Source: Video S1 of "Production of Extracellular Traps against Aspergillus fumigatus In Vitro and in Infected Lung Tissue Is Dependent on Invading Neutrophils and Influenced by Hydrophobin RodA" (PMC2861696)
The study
The authors examine how neutrophils respond to different growth forms of the fungus Aspergillus fumigatus, in culture and in infected mouse lung, including whether they release extracellular DNA (neutrophil extracellular traps).

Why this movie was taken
Static images did not show cell movements and fungal contacts over time, so live cultures were filmed. Freshly isolated, unstimulated human neutrophils were mixed with A. fumigatus conidia pre-swollen in RPMI medium (150 min per the caption; the methods say 3-4 h), in a chamber at 37°C. Single panel, widefield: transmitted light (grey) overlaid with fluorescence. Calcofluor white marks conidia and germ tubes (blue-pink). Propidium iodide in the medium (red) marks DNA the dye can reach, such as extracellular DNA or DNA in dead cells. The caption gives one picture every 30 s for 5 h; the printed clock runs from 0 to 239 min over 240 frames, so about 1 min per frame in this file. Scale bar 20 µm.

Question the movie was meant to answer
How do neutrophils behave around the fungus over several hours, and does the DNA signal change, when, where and how fast?

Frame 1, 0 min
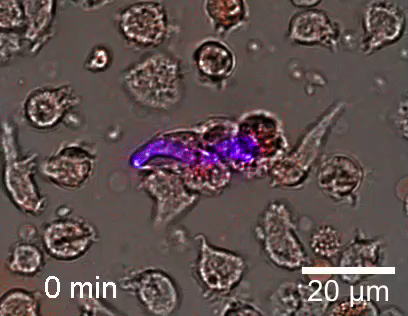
Human neutrophils are confronting *Aspergillus fumigatus* that is switching from spore to filament. Calcofluor white binds chitin in the fungal wall. In other work, swelling conidia shed their hydrophobic coat and expose β-glucan, which neutrophils sense chiefly through CR3, the receptor needed for both hyphal killing and DNA release in response to this fungus [PMC5986955]. Neutrophils can engulf small conidia, but a germ tube may outgrow a 10 µm cell, leaving them to spread over it and attack with oxidants, granule proteins and possibly neutrophil extracellular traps (NETs). Propidium iodide cannot cross an intact membrane, so a strong rise would report membrane rupture or released chromatin; by itself it cannot separate NETs from ordinary death.

At the start the fungus has already germinated: a curved germ tube, close to 20 µm long, extends from a calcofluor-bright clump, giving about 28 µm in all. Several neutrophils are pressed along its flanks and around the clump, while the tip is still largely exposed. One attached cell tapers away from the hypha, as though its front were anchored on the fungus and its rear trailing. Many surrounding cells are polarised or ruffled, so probably motile; others are round. Propidium iodide gives only specks in the cluster and a faint tint in a few cells, with no extracellular cloud, so recruitment and contact have preceded any substantial DNA exposure here.

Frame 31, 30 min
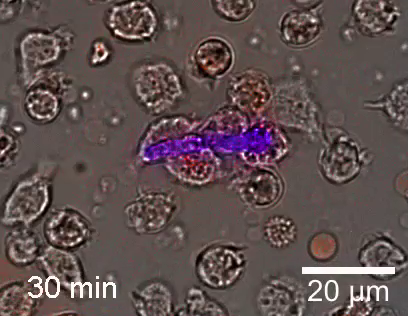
Some neutrophils have settled on the fungus while others only visit. Four cells now form a fairly stable jacket: two dome-shaped along one flank, one on the opposite flank and one around the thick end. The dome near the tip spread within about 10-15 minutes and stayed, covering much of the side that was exposed. Such broad contact suggests frustrated phagocytosis, probably with receptor engagement driving actin-based spreading against a target too long to engulf. Outside this jacket, cells join, crawl past and leave within minutes; one appears to pass over the thick end around 25 minutes.

The calcofluor-marked fungus straightens but remains about 28 µm long overall. Neutrophil traction could have bent it, and the lack of net extension fits growth restraint, though this movie has no neutrophil-free control.

Propidium iodide remains granular in the attached cells, without a bright nucleus or spreading cloud, so half an hour of close contact has not visibly caused rupture or DNA release. The smooth tinted disc nearby is probably an erythrocyte or ghost, not newly exposed DNA.

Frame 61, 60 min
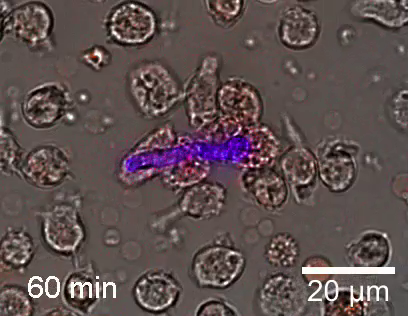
The neutrophils are completing their enclosure of the fungus and adding a second layer. The dome near the tip sends a thin sheet over the apex at about 45 min, and by now it lines both sides, so one cell caps the site where a hypha normally adds new wall. This probably reflects continued actin-driven cup extension. The whole fungus is still about 27-28 µm long, consistent with restrained growth, though loss of viability cannot be judged here.

The fungus and its attached cells have shifted about 2-3 µm toward the tip relative to stationary debris, undoing a similar slide toward the thick end during the first half hour. Such back-and-forth is probably a tug-of-war between neutrophils pulling on opposite ends. Two polarised cells dock on opposite flanks by about 45 min, tails pointing away, and remain. Chemoattractants such as LTB4 from engaged neutrophils could retain them, as in other neutrophil clusters.

Propidium iodide remains granular in the attached cells. A diffuse haze enters the field at about 32 min, crosses the cluster around 36-37 min and leaves by 40 min, with a dark blurred body at its centre, so it is probably a dead cell or stained debris drifting past out of focus. An hour of contact therefore still shows no clear DNA release from the cells on the fungus.

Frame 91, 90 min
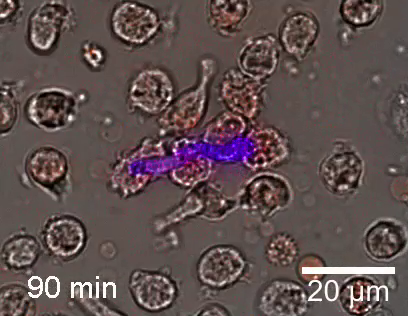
The neutrophils now work as two populations: a fixed inner jacket and a restless outer layer. The inner cells stay on the fungus, and from about 75 min the tip cell shifts its body over the apex until ruffled cytoplasm extends about 4 µm past it, up from 1-2 µm. Probably its actin machinery keeps advancing along the wall and bunches where the target ends. The fungus remains about 27 µm long, still consistent with arrested extension.

The docked outer cells do not settle. One leaves the jacket at about 63-64 min and returns only intermittently. The other presses against the shaft beside the tip cell from about 62 to 70 min, backs off by 72 min and comes back at 80 min. Both trail long tails toward 90 min. Another spreads against the thick end near 80 min and apparently crawls on around the cluster. With the wall largely occupied, they probably follow chemoattractant without gaining firm fungal adhesion.

Propidium iodide remains granular in attached cells, with no filled nucleus or lasting extracellular cloud. Ninety minutes of contact, with continued motility, therefore has not led to visible DNA release here.

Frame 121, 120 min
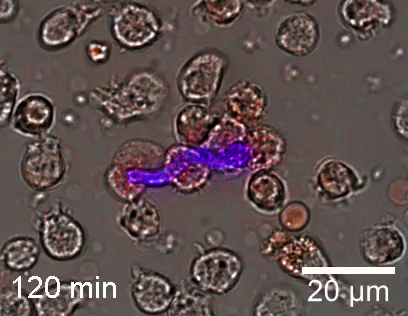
The neutrophil capping the apex is changing state. Between about 95 and 105 min it gathers into a compact, ruffled mass at the apex, baring a stretch of shaft, and pale lobes and a clear vesicle 3-4 µm across appear beside it from about 97 to 112 min. They may be blebs shed by this cell, or pieces of the neutrophil touching it. By 115 min its outline smooths, at 117 min a clear bleb rises from its margin along one flank, and within about 3 min that bleb is a pale dome roughly 10 µm wide. Swelling with loss of ruffles suggests failing cortical actin or volume control, a possible step toward lysis or NET release. Propidium iodide is slightly denser around the apex from about 105 min, but there is no filled nucleus or cloud, so DNA release is not established.

The other inner cells hold, one now apparently collaring the mid-shaft, where a gentle bend has formed, probably from traction. The fungus remains about 27 µm long. One tailed outer cell rounds up against the jacket. The other moves to the tip by 92-95 min, then apparently retreats and returns several times (102-103, 111 and 117 min), and is docked on the swelling cell from 118 min. Its attention precedes the swelling, but contact alone cannot show that it caused it.

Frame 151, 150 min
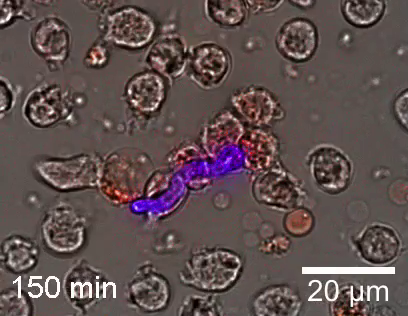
The neutrophil that capped the apex is losing its integrity, while another takes over the distal shaft and displaces it. The bleb and the cell body form two lobes around 126-134 min, which merge by 135-136 min into a smooth, pale balloon, now about 12 µm wide. Membrane detachment from cortical actin and water influx probably drive this. Propidium iodide gathers into a patchy band between the lobes at about 126 min, settles on the fungal side from about 135 min and is more extensive by 150 min. This suggests nucleic acid becoming accessible in a failing cell, but it is patchy and confined, with no spreading cloud, so lysis fits at least as well as NET release.

The replacement is the neutrophil already docked on the failing cell: it flattens at 124 min and wraps the distal shaft by 126 min. The failing cell then comes off the wall, ending up beside the tip, while the tip swings about 7 µm away from it between 126 and 142 min. Traction from the replacement probably bent the fungus. The apex remains bare from about 130 min, yet the fungus is still only about 28 µm long, suggesting restraint beyond physical capping. At about 148-150 min a polarised neutrophil contacts the balloon, perhaps drawn by released danger signals.

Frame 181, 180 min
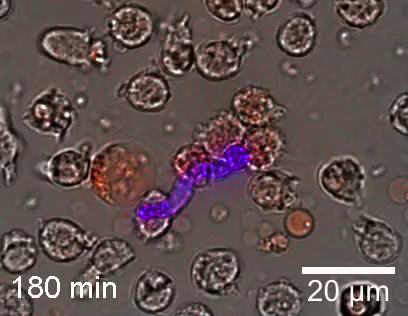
The failing neutrophil is still swelling, from about 12 to 14 µm, but it remains a bounded balloon. At 151-152 min the visiting neutrophil wedges itself between the balloon and the fungal tip, and the propidium iodide-rich crescent, until then beside the fungus, lies on the visitor's side by 153-155 min. The earlier fungal-side signal was therefore no lasting discharge onto the hypha; the visitor probably rolled the balloon or shifted its contents. At 167-169 min two neutrophils squeeze a stained knob at the balloon's margin, which rounds out again by 170-171 min without leaking, so the membrane still holds under strain. Tinted clumps appear through the interior by 165 min, and the tint is broader at 180 min. Dispersing chromatin with only limited dye access would fit, whether lytic or pre-NET, but no extracellular cloud forms. The visitor repeatedly rounds and stretches, breaks contact briefly around 173-176 min and returns, without visibly engulfing the balloon.

Meanwhile, the replacement neutrophil slides from the distal shaft to the apex, encasing it from about 165-170 min and baring part of the shaft. The mid-shaft cell rounds up by 160 min and carries denser propidium iodide, possibly early stress, but shows no ballooning. The fungus remains about 28 µm long, still restrained.

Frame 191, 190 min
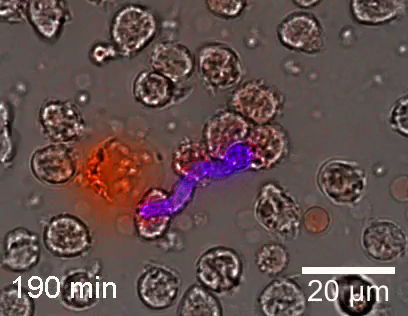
The swollen neutrophil finally ruptures, giving the movie's first clear extracellular DNA signal. It holds as a bounded balloon of about 14 µm through 188 min. At 189 min its outline still stands, but propidium iodide has spread a few micrometres beyond it on one flank only, the crescent side; by 190 min the smooth margin has broken up and haze surrounds it (some of it probably out-of-focus glow). A local leak thus becomes open rupture within about 2 min, after roughly an hour of swelling. The sharp jump suggests the membrane had limited dye access until then. Sudden escape of decondensed chromatin fits NET release; in stimulated neutrophils elsewhere, about an hour of intracellular chromatin swelling likewise ends in membrane rupture [PMC6138659]. Lytic death could also spill DNA, and no fibres are resolved.

The first visitor lets go by about 182 min. Another neutrophil polarises, touches the balloon around 185-187 min, pulls away by 188 min and rounds up nearby by 190 min. A neighbouring cell on the crescent side has edged back to within about a micrometre by 189 min, where the leak starts. Such contacts could have stressed the membrane, but timing and position alone cannot show this.

The cloud lies beside the fungus, which is still about 28 µm long; its attached neutrophils stay in place, without ballooning.

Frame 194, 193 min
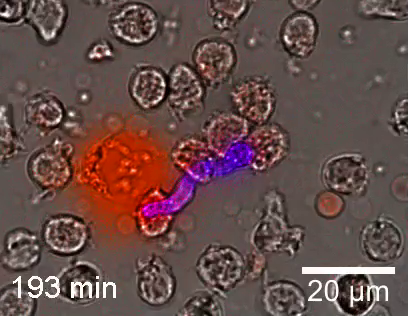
The ruptured neutrophil's DNA is spreading out of its remains and now reaches the fungal tip. Propidium iodide widens from a core of about 16 µm at 190 min to a cloud roughly 23 µm across, with fainter haze to nearly 30 µm, mostly by 192 min with little further spread by 193 min. It extends first on the leaking flank and toward the tip, then fills the opposite side. The granular remnants barely move, so the cell body is not expanding; a soft chromatin mass is probably unfolding around it as dye binds newly exposed DNA. Its speed fits NET release, but lytic spillage is still possible, and no fibres are resolved.

The cloud overlaps the neutrophil on the apex, and propidium iodide rises along the distal shaft, most strongly near the tip. DNA may be coating the wall, though widefield glow could add to this; dye entry into a damaged hypha is less likely given the gradient.

The nearby neutrophil points toward the cloud at 191 min, rounds up, then ruffles by 193 min, so it remains active. The other attached cells hold, and the fungus stays about 27-28 µm long.

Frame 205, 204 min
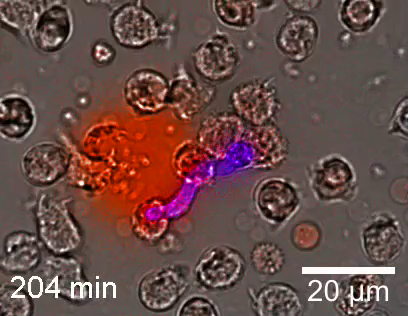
The released DNA persists as a soft mass, and a living neutrophil has moved in to push it about. The neutrophil arrives at 195 min with its tail trailing and drives into the remnants' outer rim by 196-197 min. By 198 min the mass has moved with it: the edge nearest the thick half of the fungus advances about 6 µm, while the edge on the tip side draws in by about 3 µm. It partly returns by 202 min and is pushed again by 204 min, as the neutrophil rounds and stretches and the rim is reshaped into an arc. The mass has also grown to about 26 µm across, with more total propidium iodide than at 193 min, so it is still unfolding or taking up dye. Freely dissolving DNA fragments should have dispersed; staying together and moving as one body supports a cohesive chromatin mesh, though not a NET specifically. This could be scavenging, but no engulfment is clear. The neutrophil's rear, outside the cloud, stays unstained, so the tint over its body is probably overlap. A second neutrophil probes the edge at 197 min, then withdraws.

The mid-shaft neutrophil has contracted to a rounder 7-8 µm and looks richer in propidium iodide, from overlying DNA or early damage. Signal along the fungus now extends back toward mid-shaft, consistent with DNA contact or glow; the fungus has not lengthened.

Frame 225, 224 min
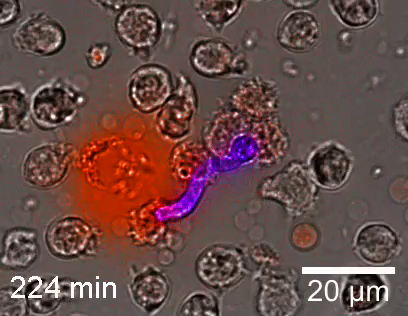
The released DNA springs back and settles once the neutrophil stops pushing it. That neutrophil stretches out along the remnants' rim at 207-209 min and is free by 211 min, with no obvious propidium iodide-rich cargo. The displaced edges return close to their earlier positions by about 212 min, and the granular arc left behind barely moves afterwards. Such recoil suggests an elastic, partly anchored chromatin mass, which a loose cloud of fragments would not be, but it does not identify a NET specifically. Total propidium iodide stops rising at about 211-215 min, so unfolding and dye binding are probably complete. Others touch the cloud's edge, including one that reaches in near the mid-shaft at 207 min, then withdraws. Contact alone evidently does not trigger rupture here, and no second release occurs.

The mid-shaft neutrophil re-spreads and ruffles by 224 min, so its rounding was reversible and early damage is less likely. The fungal tip slides about 2 µm away from the deposit between 211 and 224 min and partly out of the apical cell, which stays behind and becomes ragged, probably from renewed ruffling, though early failure is possible.

Propidium iodide along the distal shaft weakens relative to calcofluor over the same minutes, so the earlier signal was probably glow or loosely associated DNA rather than a lasting coat; focus may contribute. The fungus remains about 27 µm long, still restrained.

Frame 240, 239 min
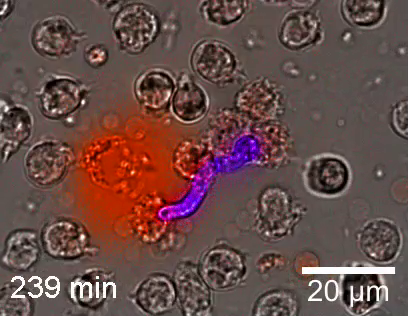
The neutrophils end the movie still patrolling a persistent deposit of released DNA, and no second cell ruptures. The granular remnants, and the extent and total propidium iodide of the mass around them (about 27 µm across), have held steady since about 215 min, 49 min after rupture. Neither diffusion, nuclease digestion nor scavenging has visibly cleared them, although the mass is so bright at its centre that a modest loss there could be missed.

A neutrophil beside the deposit stretches down to the mid-shaft cell around 229-232 min, pulls back, puts a thin process into the cloud's edge at 236 min, then rounds up. Another extends a long tail by 234-236 min; by 239 min a round cell sits back on the tail side, probably the same cell after retracting. Such reversible polarity indicates working actomyosin, so living cells can touch this material without visibly rupturing.

The apical neutrophil stays ragged but neither swells nor fills with propidium iodide, which argues against early failure. The tip keeps sliding out of it, away from the deposit, and the signal along the distal shaft falls nearly to its level before rupture. The fungus remains about 27-28 µm long. Its arrest preceded DNA release, so early restraint, if neutrophil-driven, did not require that DNA; whether the fungus is dead remains unknown.

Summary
Neutrophils treat the germinating fungus as a target too long to swallow: they spread over it, hold it and replace one another. Four cells formed a fairly stable jacket by 30 min, and one capped the apex by 60 min, while outer cells docked and left. The fungus slid back and forth and bent, probably under neutrophil traction, but stayed about 26-28 µm long.

The capping cell gathered at the apex around 95-105 min, put out a bleb at 117 min and became a smooth balloon by 135-136 min, probably through cortical failure and water influx. A neutrophil docked on it wrapped the distal shaft at 126 min, displaced it from the wall and covered the apex by 165-170 min. The balloon reached about 14 µm, leaked on one flank at 189 min and was open by 190 min. Its DNA spread to about 23 µm by 192-193 min and to 26-27 µm by about 204-215 min, then stayed constant. A neutrophil pushed the mass several micrometres; it sprang back and was not visibly cleared.

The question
The movie answers this partly. Neutrophils attach, spread and exchange for hours; the frames at 0, 90 and 180 min show this well. The DNA signal clearly changes once: granular propidium iodide gives way to a tinted balloon by 180 min, then to an extracellular cloud beside the distal fungus, which starts at 189 min, has mostly spread by 192-193 min and persists at 239 min. The movie does not establish the mechanism. Abrupt release, persistence and elastic recoil fit a NET, but lytic spillage remains possible because no fibres or NET proteins are resolved. In the study's companion movie, added DNase I clears a similar propidium iodide haze within about 10 min, so comparable haze in this system can be DNA. Here nothing digests it visibly. One event around one fungus, without a fungus-free control, cannot give frequency or prove fungal triggering.

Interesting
First, the fungus does not visibly lengthen or branch even before DNA release, including while its apex is bare around 130-165 min. Oxidants, granule proteins or nutrient sequestration could restrain it; neutrophils slow *A. fumigatus* tips elsewhere, although branching often follows [PMC5261818]. Calcofluor itself slows tip growth in another fungus [PMC13257285], and repeated illumination could also contribute. I am confident of the lack of extension, not its cause or fungal viability. Neutrophil-free and dye-free controls, NADPH oxidase inhibition, DNase, zinc or iron supplementation and regrowth assays would test this.

Second, one neutrophil balloons for nearly an hour before rupturing, while neighbours on the same fungus survive. The duration resembles the chromatin-swelling phase of stimulated NET release [PMC6138659], but in that study cells reached only the height of resting round cells; this balloon is clearly wider than its neighbours, so water influx may matter more. Prolonged apical engagement or tugging by other neutrophils might push a cell toward lysis, or this cell may simply have been fragile. I am confident of the sequence, but unsure of the cause. Many single-cell tracks with membrane, chromatin and calcium reporters, plus PAD4 or gasdermin D inhibition, would help.

Third, neutrophils repeatedly visit the balloon and remains, yet none visibly ruptures. They may follow danger signals and tolerate released DNA; chance encounters remain possible. Tracking against randomised paths, with LTB4-receptor blockade or DNase, would test this.

